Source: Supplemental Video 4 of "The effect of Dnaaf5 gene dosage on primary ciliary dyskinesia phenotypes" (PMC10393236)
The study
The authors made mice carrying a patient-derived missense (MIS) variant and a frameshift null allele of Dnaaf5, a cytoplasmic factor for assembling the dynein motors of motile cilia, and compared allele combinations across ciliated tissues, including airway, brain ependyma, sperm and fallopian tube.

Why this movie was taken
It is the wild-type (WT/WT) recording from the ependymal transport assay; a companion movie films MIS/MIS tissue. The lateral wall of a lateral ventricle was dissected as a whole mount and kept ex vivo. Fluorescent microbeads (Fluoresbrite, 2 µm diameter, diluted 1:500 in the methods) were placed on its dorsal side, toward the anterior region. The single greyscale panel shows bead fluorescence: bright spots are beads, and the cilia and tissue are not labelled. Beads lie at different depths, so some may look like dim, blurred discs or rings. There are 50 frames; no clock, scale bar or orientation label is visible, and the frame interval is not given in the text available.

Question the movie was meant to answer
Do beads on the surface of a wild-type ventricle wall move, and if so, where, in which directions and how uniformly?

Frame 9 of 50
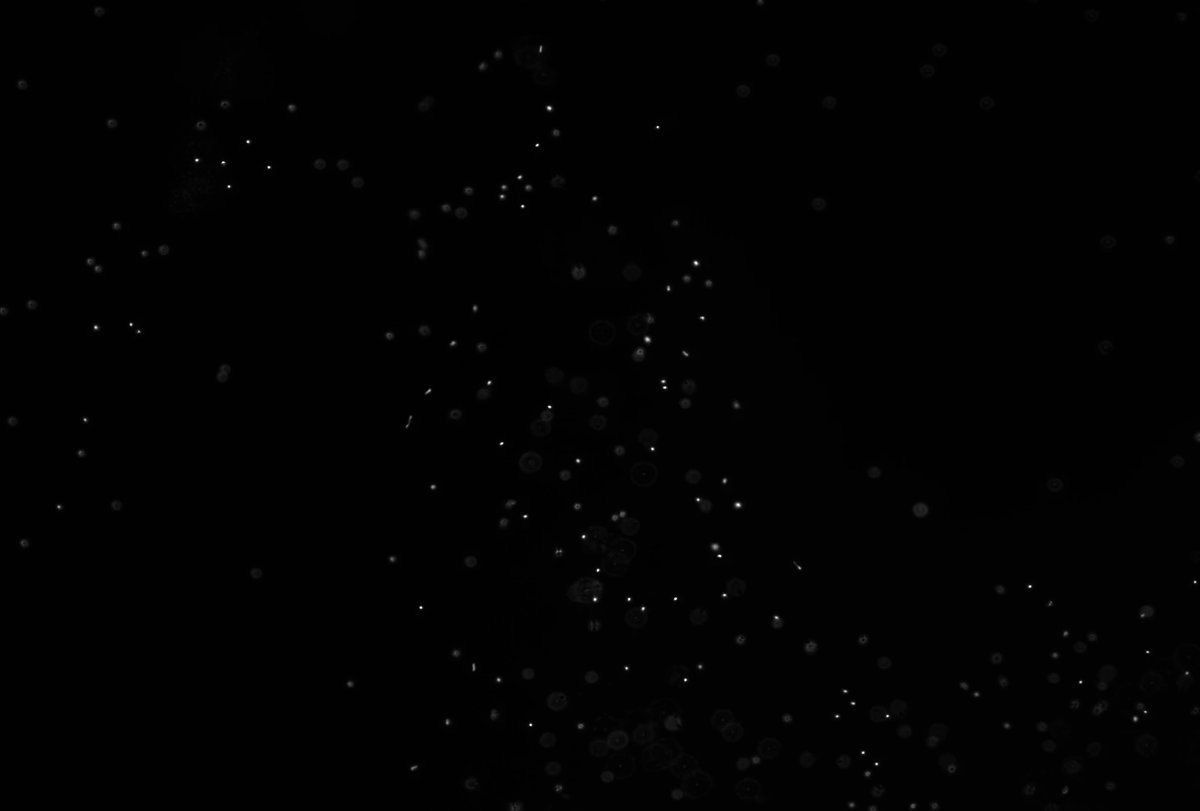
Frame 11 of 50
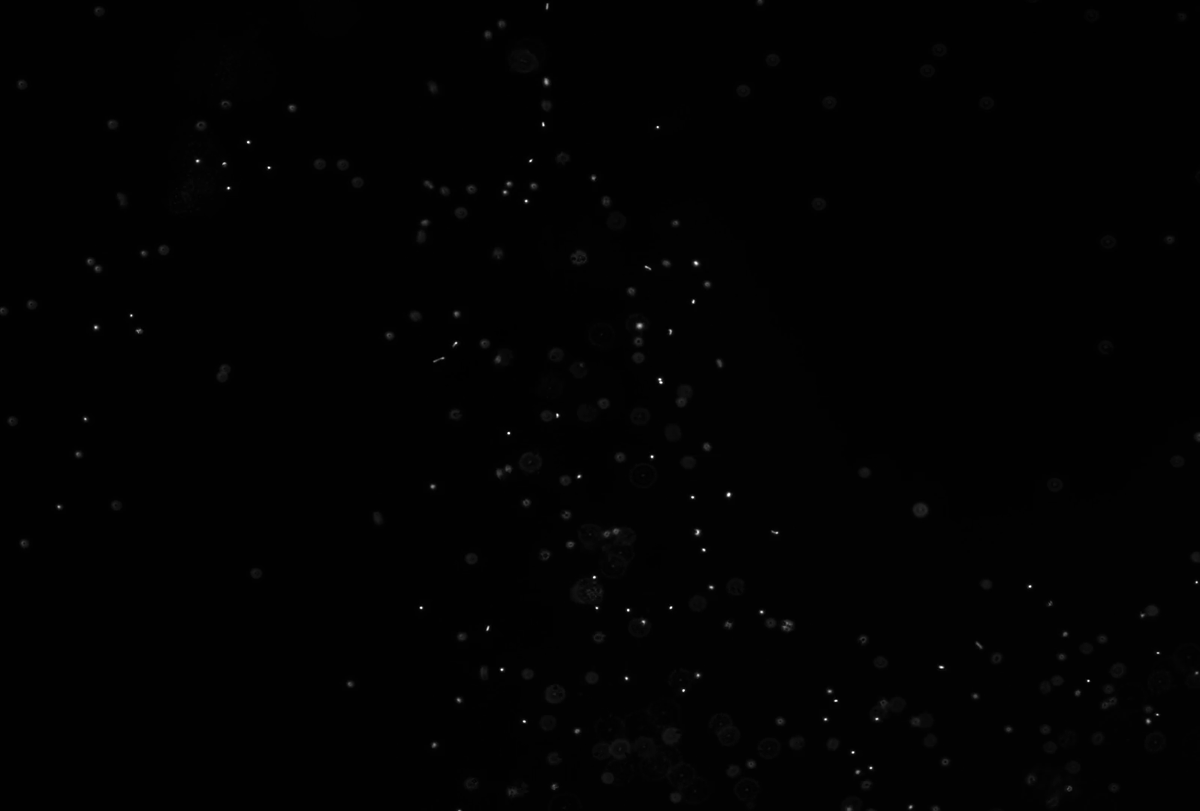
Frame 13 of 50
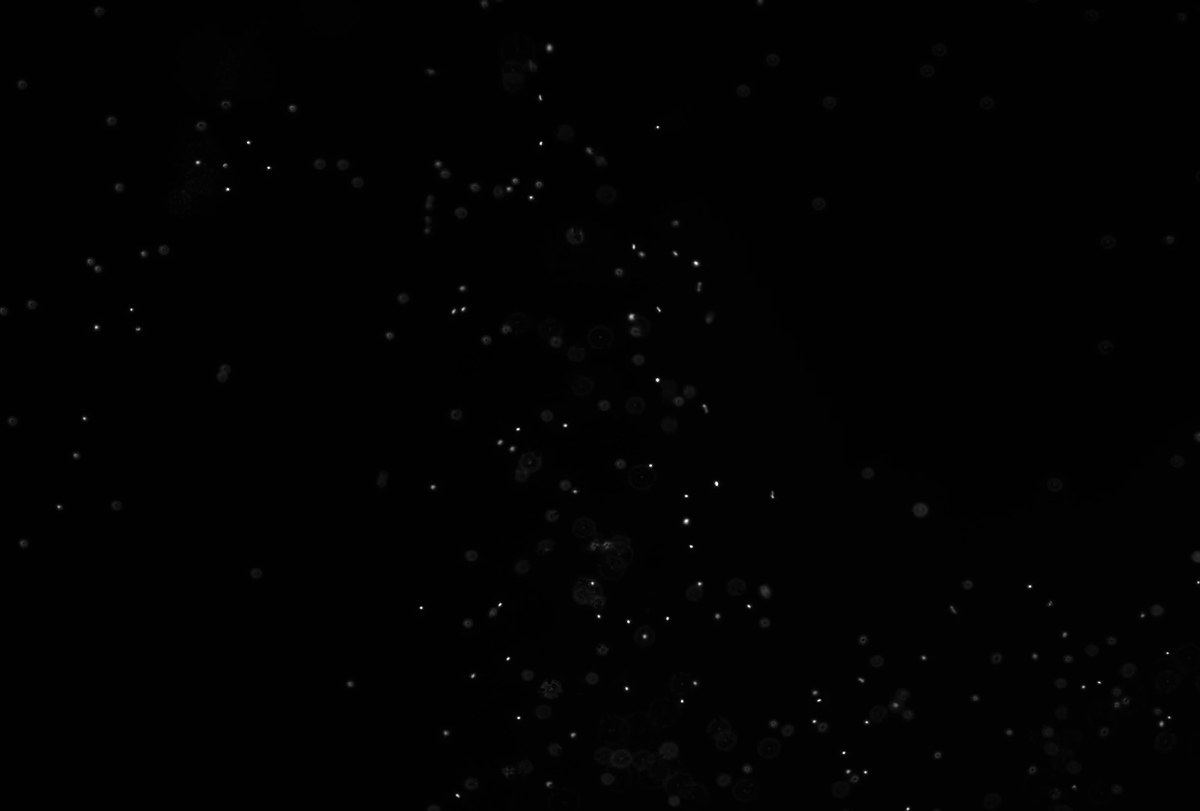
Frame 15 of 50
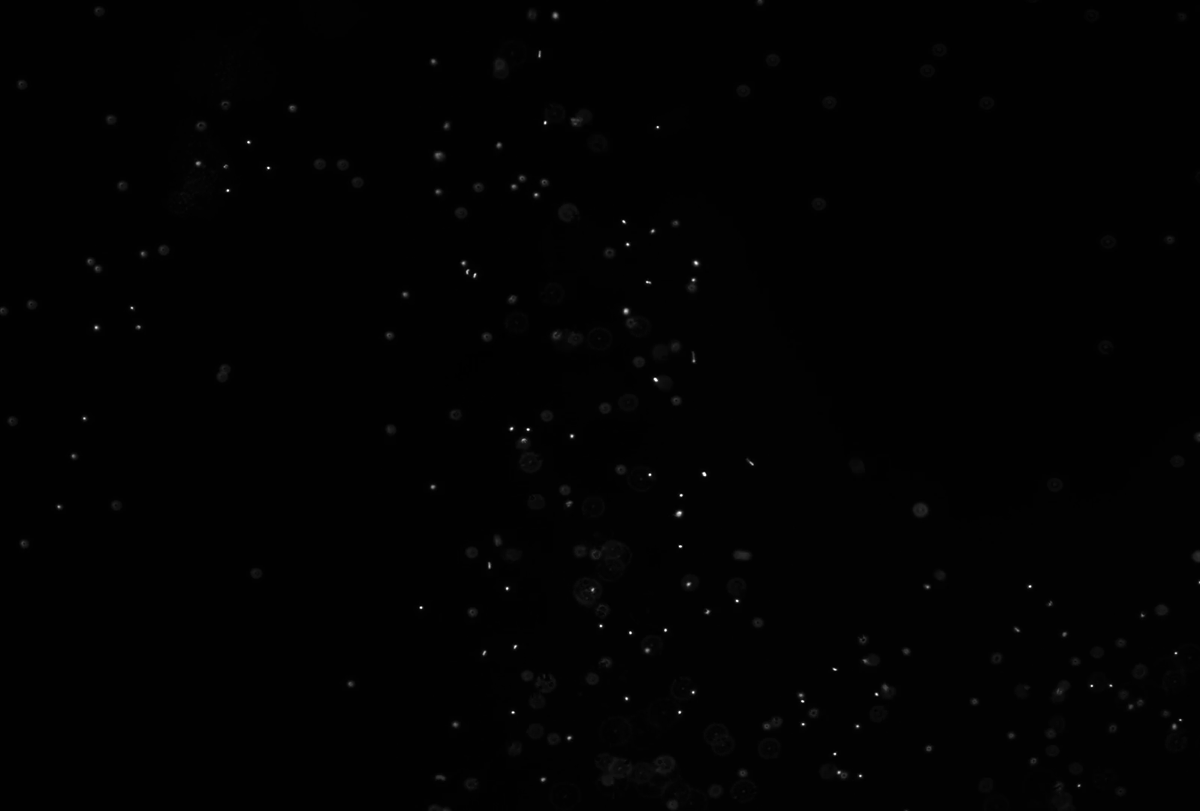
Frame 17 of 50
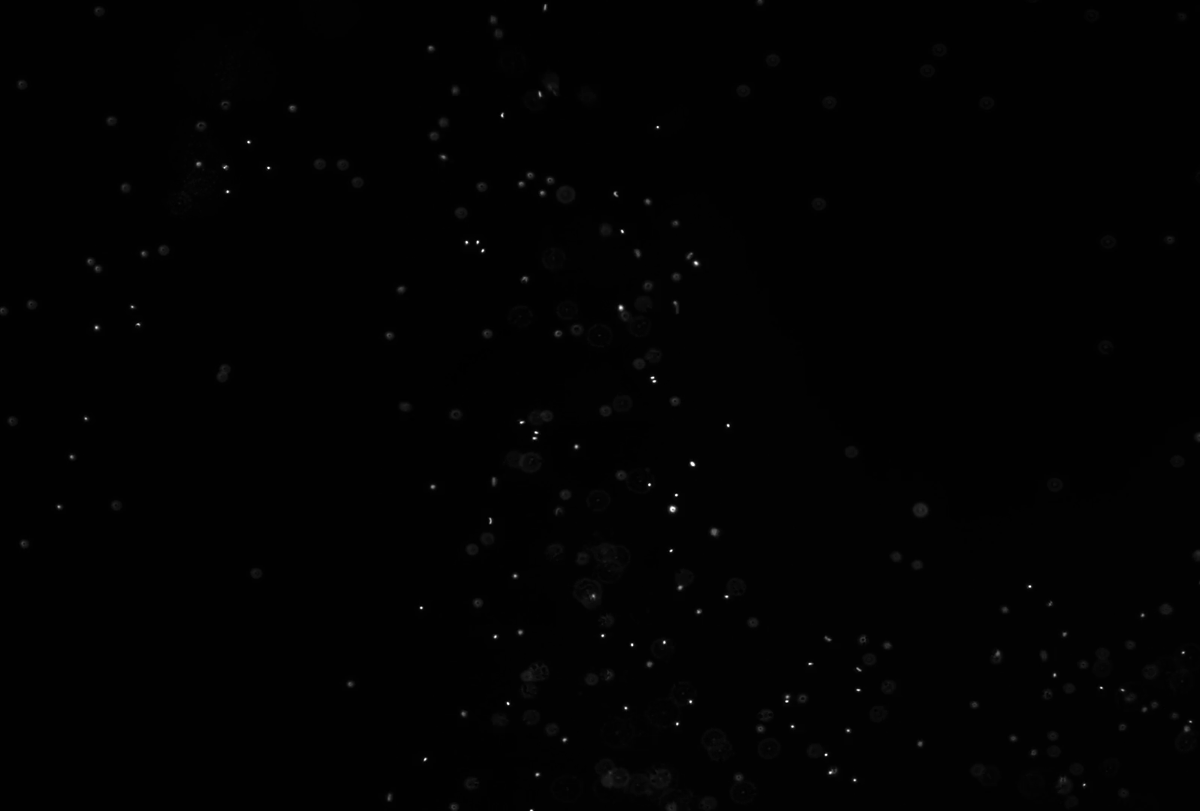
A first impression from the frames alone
Two back-to-back eddies share a central return current on wild-type wall. Seen: both flanks carry beads toward the narrow end, beads just inside slide across, central beads retreat, and the late return pair bends toward the fast flank. Single beads trace the turns: one reverses near the narrow end around frames 15-27 and another rotates more than half a circle over frames 12-33. The background suggests only bead motion on the surface, not recirculation. Inference: such circulation could retain particles locally instead of clearing them. Margin-driven recirculation shaped by the dish, wall relief and oppositely beating central cilia all remain possible.

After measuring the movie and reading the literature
Beads loop back on normal brain-ventricle wall
In one five-second recording of a normal mouse brain-ventricle wall in a dish, beads stream the same way along both edges of a band while a slower stream between them runs backward, and some beads turn from an edge into the backward stream.

What drives this flow, and whether it holds particles back, could not be tested: cilia are not imaged, the chamber was not varied, and five seconds is too short for a full loop. What can be said comes from one wild-type movie.

Beating cilia cover the wall of a brain ventricle, and beads show where the fluid goes. Here beads run toward the narrow end of a tapering band along both edges, while in the wider part the middle runs backward. This is visible without tracking. Of tracked segments, 22 of 22 on the left edge and 40 of 47 on the right go toward the narrow end, while 75 of 78 in the centre go away from it, in both halves of the movie. Mean speeds along the band are 58, 37 and 23 µm/s, using the supplement's scale and frame rate. Static beads do not drift.

Beads do change streams: 6 of 42 left-edge tracks and 23 of 71 right-edge tracks later turn back. The largest turn is 227 degrees. The reader's picture needs narrowing. Beyond a stagnation region about 320 pixels from the top, everything moves outward, and just below it the centre is mixed. The left has two small stacked eddies; the right is an open U-turn, so two closed back-to-back eddies are not shown. The sideways bend of the return is present throughout, not only late.

How much flow recirculates is unsettled. A flux estimate puts the return at 5-47% of the outward flow, but up and down crossings are nearly equal in the lower band, and most tracks have no known fate.

Unconnected layers are unlikely in this movie: bright and dim beads mostly agree, although dim right-edge beads agree less. Turnover in depth remains possible, because the 2D flow converges. In the MIS/MIS movie bright and dim beads disagree, which keeps a chamber effect open; its field is unmatched, and it shows no comparable pair (0 of 1).

The source paper draws loops in wild-type and WT/MIS track maps in Figure 3E but discusses speed and distance. The nearest report describes curved local microflows in wild-type lateral ventricle explants; opposing streams and whirls are known from the third ventricle. What remains new is the particular layout in one specimen: two edge streams around an opposite central stream. It is a good example of a known kind of flow.

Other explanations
1) Passive return flow forced by dish, tissue edge or wall relief, with cilia active mainly on the flanks (about 0.35). For: flanks follow edges beyond which beads are almost all still; the centre is slowest; negative 2D divergence allows turnover in depth. In MIS/MIS, bright and dim beads disagree (mean cosine 0.13, 39% of cells opposed), bright beads drifting down at 8-9 µm/s and dim ones slightly up. Against: no test of the chamber exists, so nothing decisive. Not excluded.
2) Two unconnected layers (about 0.05). Against: WT bright and dim flow mostly agree (cosine 0.70, 9% of cells opposed); centre is down in every brightness class (89-100%) and left flank up in every class (92-100%); 29 flank tracks turn down. For: right-flank dim beads agree less (63-68% up, against 86-97% of bright). Brightness is only a proxy for depth.
3) Drift, tracking swaps or splices (under 0.02). Against: static control, smooth frame differences, and loops visible without tracking.
4) Transient flow after bead deposition, or convection (about 0.05). Stable over 5 s; slower decay untested.

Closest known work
Nearest: PMC11870595 (opened, passages). Wild-type mouse lateral ventricle explants with 2 µm beads show a posterior-anterior mainstream plus straight and curved local microflows in differing directions, over domains of differing cilia beat orientation. Same tissue and assay. Left as new: in the passages read, no two marginal streams around one opposite central stream with a stagnation region.
PMC7017332 (opened, passages): third-ventricle explants show straight and bent flows and whirls; two directly opposing flows lie over oppositely beating cilia, and whirls subdivide the volume. Same kind of flow, different ventricle.
PMC12344991 (opened, passages): zebrafish model where cilia traction gives vortices and compartments. Same retention idea, different animal.
PMC10393236 (source): Figure 3E already draws wild-type loops.

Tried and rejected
My earlier reading that most flank flow passes through: withdrawn, because track fates and crossing counts disagree with the flux estimate. Drift: excluded by static beads. Separate layers: unlikely in WT, though dim right-flank beads agree less. Transient pattern: both halves agree. A specifically late bend: the leftward drift is present throughout. Matching to Figure 3E by rotating tracks: not decisive. MIS/MIS as a negative control: unmatched field. Residence time: not measurable in 5 s.

